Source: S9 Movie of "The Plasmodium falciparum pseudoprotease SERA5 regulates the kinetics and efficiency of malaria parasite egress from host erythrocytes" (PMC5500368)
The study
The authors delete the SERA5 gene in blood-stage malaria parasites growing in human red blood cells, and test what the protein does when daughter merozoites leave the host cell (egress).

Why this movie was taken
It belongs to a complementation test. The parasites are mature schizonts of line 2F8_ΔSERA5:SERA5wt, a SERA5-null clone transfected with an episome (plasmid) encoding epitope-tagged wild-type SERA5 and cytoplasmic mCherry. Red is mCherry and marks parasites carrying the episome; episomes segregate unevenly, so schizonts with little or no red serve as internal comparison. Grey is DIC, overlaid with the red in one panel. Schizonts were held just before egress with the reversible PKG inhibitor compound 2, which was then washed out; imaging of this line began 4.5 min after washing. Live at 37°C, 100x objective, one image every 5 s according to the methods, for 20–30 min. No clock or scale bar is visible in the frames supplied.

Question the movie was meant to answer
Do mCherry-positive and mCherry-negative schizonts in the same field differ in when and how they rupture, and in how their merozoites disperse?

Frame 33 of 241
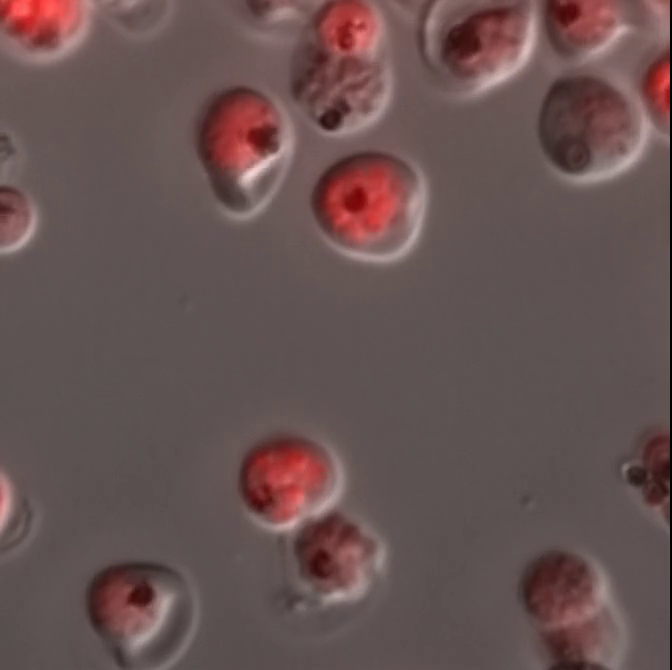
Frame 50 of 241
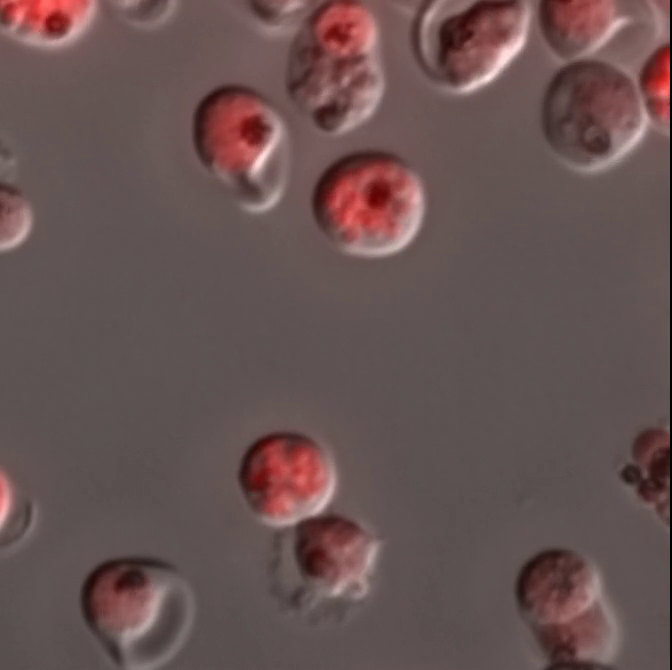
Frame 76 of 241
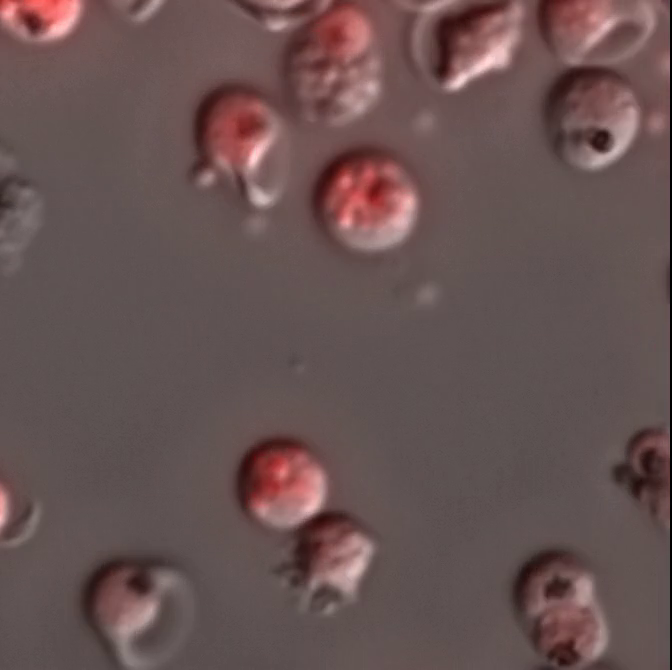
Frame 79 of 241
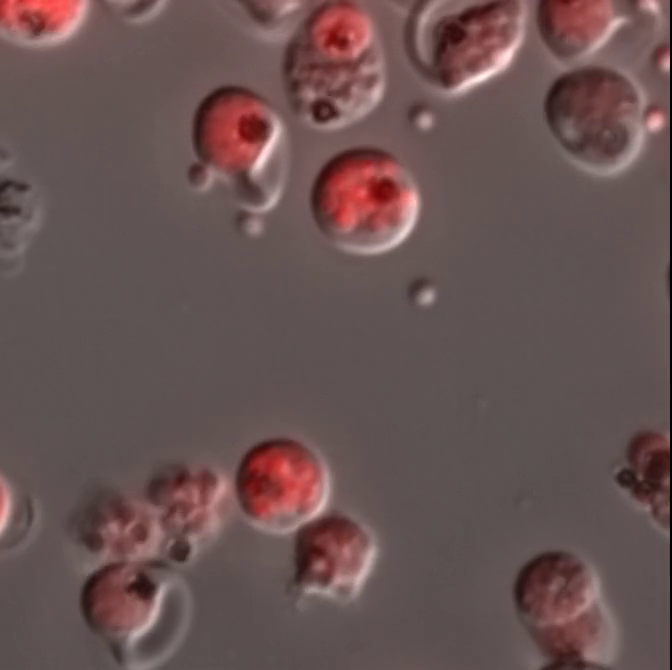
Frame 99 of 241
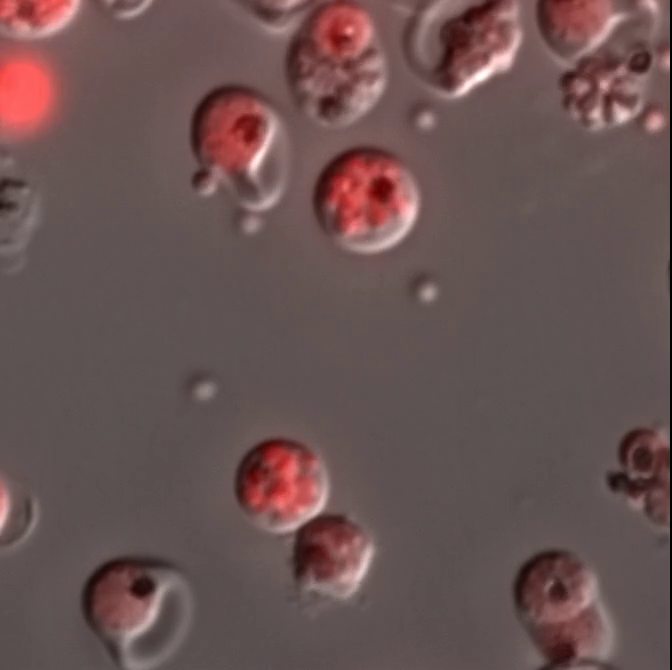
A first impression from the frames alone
The rounded, closed phase seems to lengthen in steps with episome load, while dispersal looks more like a threshold. Seen: the faintly labelled round cell has almost no rounded phase. The weakly labelled attached cell stays rounded and closed for about one minute, the modestly labelled upper-edge cell for about four, and two strong cells for about nine to ten. A further strong edge cell is round and granular from about frame 145 and still closed at 241. Merozoites disperse well only from the two strong cells, so the weak and modest cells fail alike. Inference: SERA5 dose may tune the lag before host rupture continuously, while merozoite separation needs a higher dose. An extended lag from over-expression is also possible. The sample is very small. mCherry is only a proxy for SERA5, rounding onset is judged by eye, and a bright edge cell that burst early was not seen whole.

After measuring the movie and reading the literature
Rounded phase does not track the red label
In this malaria rescue movie two brightly red schizonts stay round for about ten minutes before bursting and one dim one for about one minute, but a step-by-step link between red label and waiting time is not supported, because two equally labelled cells behave differently and two timed parasites lacking the protein also stayed round for seven minutes or more.

A malaria schizont about to release its daughters passes through a stage in which it looks round and its merozoites show as granules. The first reader proposed that this stage lengthens stepwise with episome load while dispersal behaves as a threshold. The tests that would decide this (blind timing of many cells, an mCherry-only control, direct SERA5 measurement) cannot be run on the supplied movies.

Only 3 of the 6 ranked cells have both a visible onset of rounding and a visible rupture. The weak attached cell rounds at frames 121-124 and is open by 136, about one minute. Two strong cells round at about 42-50 and open by 158 and 176, about ten minutes each. These three fit the proposed order.

The steps do not hold. The 'weak' and 'modest' cells carry the same red signal, 37 and 39 units against 97 and 103, so the clean cells give two dose classes. The modest upper-edge cell is never round, and the faint cell has no identifiable onset. Two further cells speak against the order, though both imperfectly: a bright cropped edge cell bursts at 52, soon after granules appear, and a weak, not round, tandem schizont stays closed for over nine minutes.

Other movies weaken the interpretation. In the SERA5-null clone, 2 of 2 timed cells were round and closed for at least 6.8 and 9.5 minutes before clumping. In the parental line 1 of 2 timed cells was round for about nine minutes and the other for about four. A long rounded stage can therefore occur without SERA5 and without over-expression. Two results point the other way. A positive cell with cleavage-defective SERA5 rounded for only about one minute, and a later study with a vacuole marker found natural rounding to average 106 seconds, so either ten minutes is unusual or roundness in DIC covers more than that step.

A dispersal threshold is untestable here: no fully visible intermediate cell ruptured. The two strong cells differ, one spreading from 36 to 75 pixels, the other from 34 to about 43-51 and staying partly clumped.

The paper reports the binary result, 17.1 against 12.0 minutes to rupture, and notes variable mCherry (Fig 7). Its model places the SERA5 lag before rounding (Fig 8).

Seen: two long and one short rounded phase in this field. Untested: cause, dose and generality. What is left is a question, whether functional SERA5 shifts the average rounded time, which three cells cannot answer.

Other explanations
1. Binary effect: functional SERA5 lengthens the rounded phase on average, not only the wait before it (about 15%). For: 2 of 2 strong timed cells at 9.6-10.5 min v 1 weak cell at 1 min; S10 positive cell about 1 min. Against: 2 of 2 timed S4 nulls round for at least 6.8 and 9.5 min; 1 of 2 S3 wild-type cells only about 4 min.

2. SERA5 dose continuously tunes the rounded phase (about 5%). For: 3 of 3 clean cells in order. Against: they fall into two dose classes; mCherry is driven by the CAM promoter and SERA5 by its own, so label is a weak proxy; possible early bright-edge rupture.

3. Over-expression delays rupture beyond normal (about 5%). For: the top-left cell is still closed at 241. Against: a parental S3 cell of about 9 min and others still closed at frame 300.

4. Dispersal needs a higher dose than delay (under 5%). Against: 0 fully visible intermediate cells ruptured (comma, 85, stayed closed), and the 2 strong cells differ from each other (RMS about 75 v 43-51 px).

5. Focus or drift creating the rounding: rejected for the pair and rosette, whose onsets are away from the focus steps; possible for the faint cell near frame 76.

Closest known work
Nearest opened: PMC5500368 (source; passages and Figs 7-8). Same line and movie, binary label split with later rupture and rescued dispersal. Differs: no graded dose, and the lag is placed before rounding. Left as new: only the untested idea that the rounded stage itself is longer when functional SERA5 is present.

PMC11731718 (PP1 and rounding-up; passages opened): rounding timed with a vacuole-membrane marker, 106 ± 17 s in natural egress, not changed by egress inducers although the preceding irregular stage was shortened; natural kinetics described as dispersed. Differs: about PP1, no SERA5 dose.

PMC7132891 (SERA review; searched inside): no dose result under the words searched.

PMC3265493, PMC13183284 and PMC8167364 (abstract listings only, not opened): related egress topics, different questions.

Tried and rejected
Automatic outline circularity was too unstable (about 0.6-0.88 in the same intact cell, focus-dependent), so onsets are by eye and not blind. The first ROIs were misplaced and discarded. Colour bleed and compression blocks limit intensities to coarse classes. DIC dispersal masks for the faint and tandem cells were contaminated by neighbours. S1 cells are too small for phase timing. In S10 the brightest corner cell lost its red without releasing merozoites (about frame 104-120) and was not counted as egress; a second positive S10 cell was closed and granular for minutes before clumping, not timed precisely. Not run: blind scoring, censored statistics, mCherry-only control, direct SERA5 measurement.

